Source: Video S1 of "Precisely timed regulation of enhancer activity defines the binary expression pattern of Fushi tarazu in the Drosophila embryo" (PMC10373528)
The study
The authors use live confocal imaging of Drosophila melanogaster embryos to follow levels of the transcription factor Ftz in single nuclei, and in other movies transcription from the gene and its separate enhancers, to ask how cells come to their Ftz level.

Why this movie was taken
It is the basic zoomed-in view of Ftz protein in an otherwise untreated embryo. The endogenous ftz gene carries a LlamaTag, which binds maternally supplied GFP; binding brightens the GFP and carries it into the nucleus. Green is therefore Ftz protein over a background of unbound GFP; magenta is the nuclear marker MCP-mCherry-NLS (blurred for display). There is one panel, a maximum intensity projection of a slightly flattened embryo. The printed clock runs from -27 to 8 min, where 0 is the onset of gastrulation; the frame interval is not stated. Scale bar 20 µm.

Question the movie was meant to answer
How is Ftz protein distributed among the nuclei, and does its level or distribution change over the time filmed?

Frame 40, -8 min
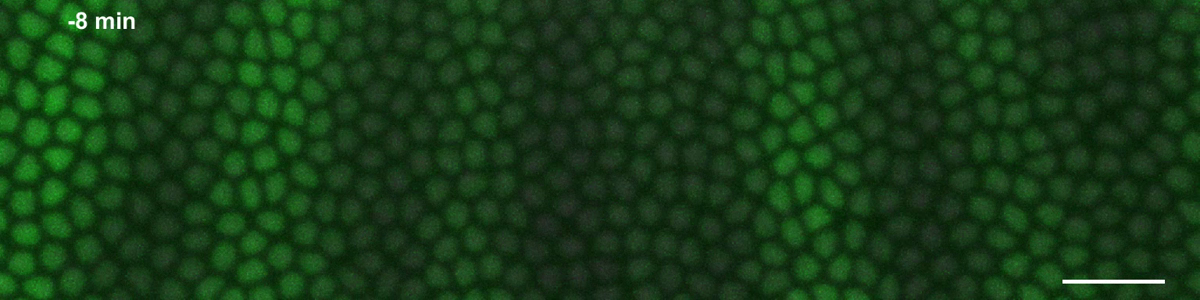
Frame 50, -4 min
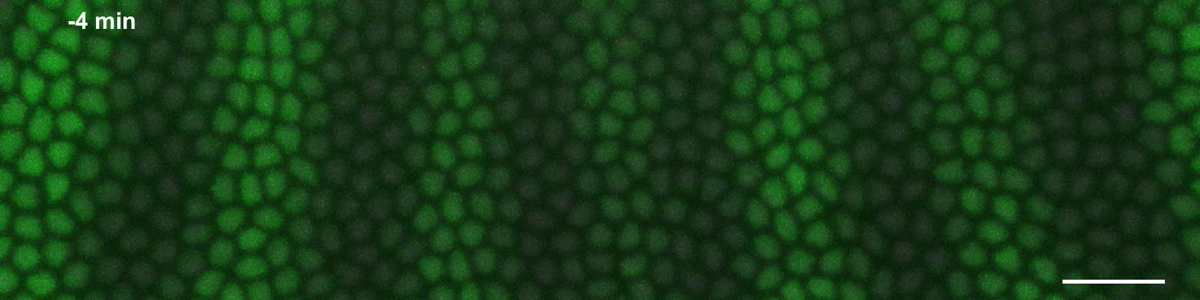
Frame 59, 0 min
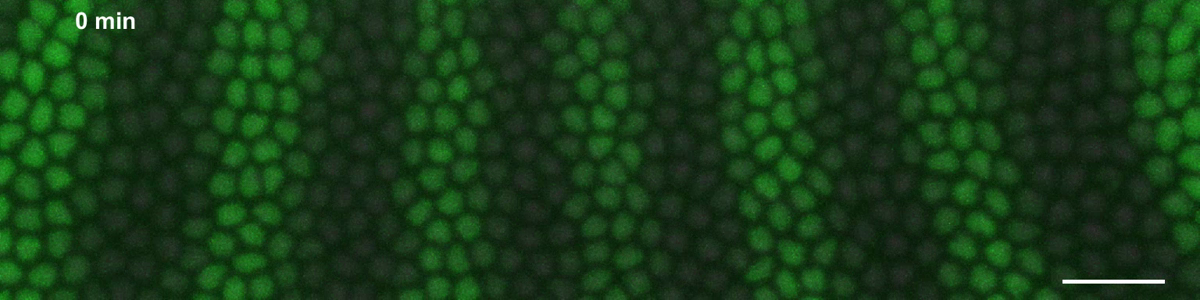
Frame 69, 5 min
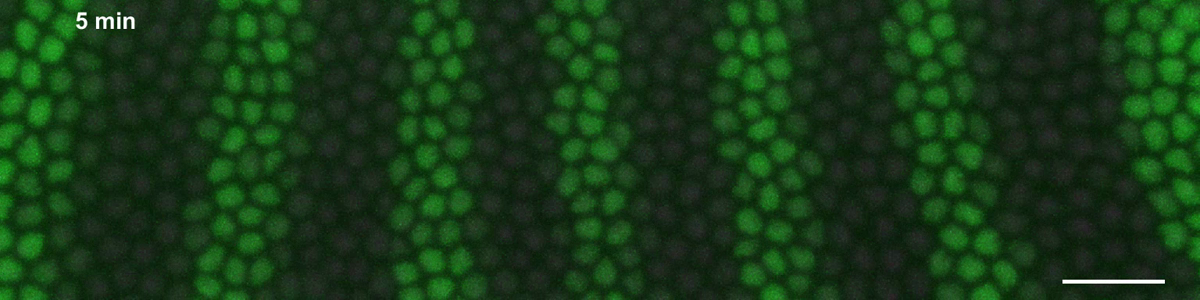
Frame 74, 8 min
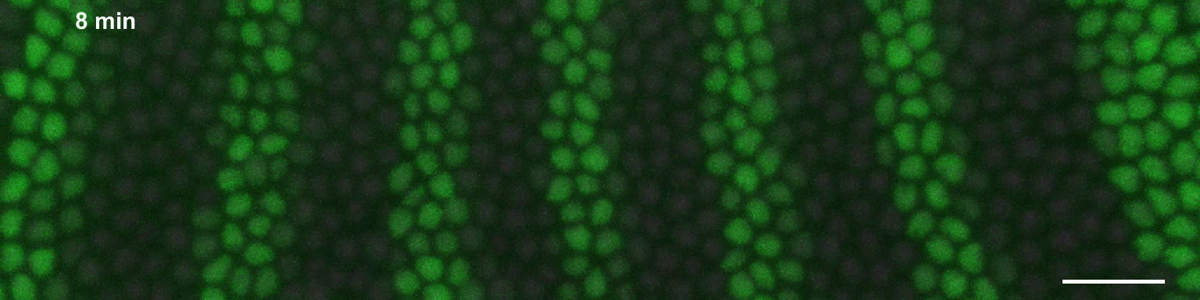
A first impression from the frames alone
Weak border nuclei, nearly side by side, reach different Ftz fates. In the frames, one weakly expressing nucleus brightens from just before gastrulation and joins the stripe by 8 min. Another, closer to the stripe's middle, stays at a weak level throughout. A third, weakly raised around -5 to 0 min, fades towards background. They lie within a few nuclei of each other and keep their places. Ftz is known to activate its own gene. Inference: these cells may sit near a threshold between self-sustaining high Ftz and decay to low Ftz, as in a bistable switch. The main alternative is that each follows a slightly different amount of activator and repressor. The persistently weak nucleus either argues against a fast switch or is being held near its threshold.

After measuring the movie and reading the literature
Late-switching Ftz border cells, already in the paper
Three neighbouring fly-embryo nuclei with weak Ftz do take different courses, and one that looked off at gastrulation switches on late, but the source paper already shows such late switchers and this movie cannot tell a Ftz threshold from earlier or later switch-on.

In the last visible Ftz stripe, three nuclei sit a few micrometres apart on the anterior edge. I followed each through all 74 frames, measuring green above that of nuclei outside stripes.

The tests that would settle the cause come first, because they cannot be done here: no transcription, repressor or perturbation is visible in this movie, and the four others opened show no Ftz protein.

What is seen: the first nucleus stays weak until about 2–3 min after gastrulation begins, then climbs from 9 to 42 units, still short of its bright neighbours. The second is not weak throughout; it rises from about 10 to 38, with a pause, and ends almost level with the first. The third peaks at 15 and ends at 11; most of its apparent fading is general dimming. The first two nuclei's late courses carry cautions: the first blurs into the third for a few frames as its rise begins, and the second may catch light from a bright neighbour.

Is there a threshold? The evidence is mixed. On anterior edges, level at gastrulation sorts 58 of 61 nuclei into high and low endings, which a threshold would predict. But nuclei that began switching on earlier would show the same pattern. Level alone is not enough: at 20–45 units, 25 of 26 anterior-edge nuclei end high against 7 of 33 on posterior edges. The first nucleus is one of three exceptions, all rising from below the cut, and it overtook the third, which had more Ftz at gastrulation; only 2 of 80 nearby pairs did this. An earlier version of my analysis, which pooled both edges, wrongly suggested that level had no influence.

The source paper decides most of the rest. Fig 4E shows a "switcher" nucleus that follows low neighbours and rises around gastrulation. Fig S6 and the Methods treat post-gastrulation risers as a regular class. In stripes 3–5 enhancer start times cluster while Ftz levels do not, and forced Ftz works only late. The authors therefore reject a Ftz threshold for the enhancer.

My reading: position-dependent instructions and staggered switch-on, about 65%. That this stripe uses the same timer is inferred. The observation is partly right; the threshold reading is not supported for these three cells, though a position-dependent threshold is not excluded; the event class is in the source paper. What is left as new is small and comes from one embryo.

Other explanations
1. A Ftz threshold with bistable self-activation. For: the 58 of 61 anterior-border split and two-peaked endings; Ftz does activate its own gene. Against: same levels fall on posterior borders; A, one of the three named cells, rose from far below the cut and reversed order with C; the paper's tests in stripes 3–5. A threshold that differs by position, or a late noisy crossing by A, is not excluded. About 20%.
2. Each nucleus follows its own activator and repressor mix. Favoured by the anterior/posterior difference; overlaps with the best explanation; repressors not measured.
3. Random time of enhancer switch-on. A's late rise fits it; cannot be separated without MS2 in the same nuclei.
4. Tracking swap or vertical overlap for A. For: A and C smear at frames 63–66. Against: steady spacing, complete tracks, smooth rise over about 10 frames, steady mCherry. About 5–10%.
5. Light spill. Unlikely for A (own peak, dip, small-disk agreement); possible contributor for B.
6. General dimming. Explains most of C's raw fall.

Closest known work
PMC10373528 (source, opened): nearest. Same event class in Fig 4E and S6; differs in embryo and stripe (3–5), and reads it as timer against threshold. Left as new: only the tracks of these three nuclei and matched-level counts in one movie.
PMC8527495 (opened in passages): reviews zebra start followed by autoregulatory maintenance; zebra deletion affects stripes unequally; no single-nucleus fates seen in those passages.
PMC10428078 (not readable): title, seen in the source record, says a bistable autoregulatory module commits embryo cells to binary fates; content unknown to me.
PMC5035143 and PMC10065802 (keyword look only, nothing relevant found); PMC7190358 and PMC6001374 (abstract openings only): Odd-paired and timer factors around gastrulation; context only.

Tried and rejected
Rejected my own first claim that starting level does not predict later change (Spearman 0.05): pooling anterior and posterior borders hid opposite relations, anterior +0.49 to +0.60 and posterior -0.34 to -0.62. Narrowed the A/C reversal: only 2 of 80 nearby pairs reverse. Looked for a difference in lowest level reached before the end: the ranges of high and low enders overlap almost completely (medians 6.7 and 5.3), so it does not sort fates. Did not use onset frames of all 96 risers as a timing test, because bright stripe-core nuclei dominate it. Other movies: no Ftz channel shown. Checked spill, disk size, mCherry, duplicate frames, track jumps. No link found in the passages read between delayed Odd-paired near the tail and late Ftz in the last stripe.

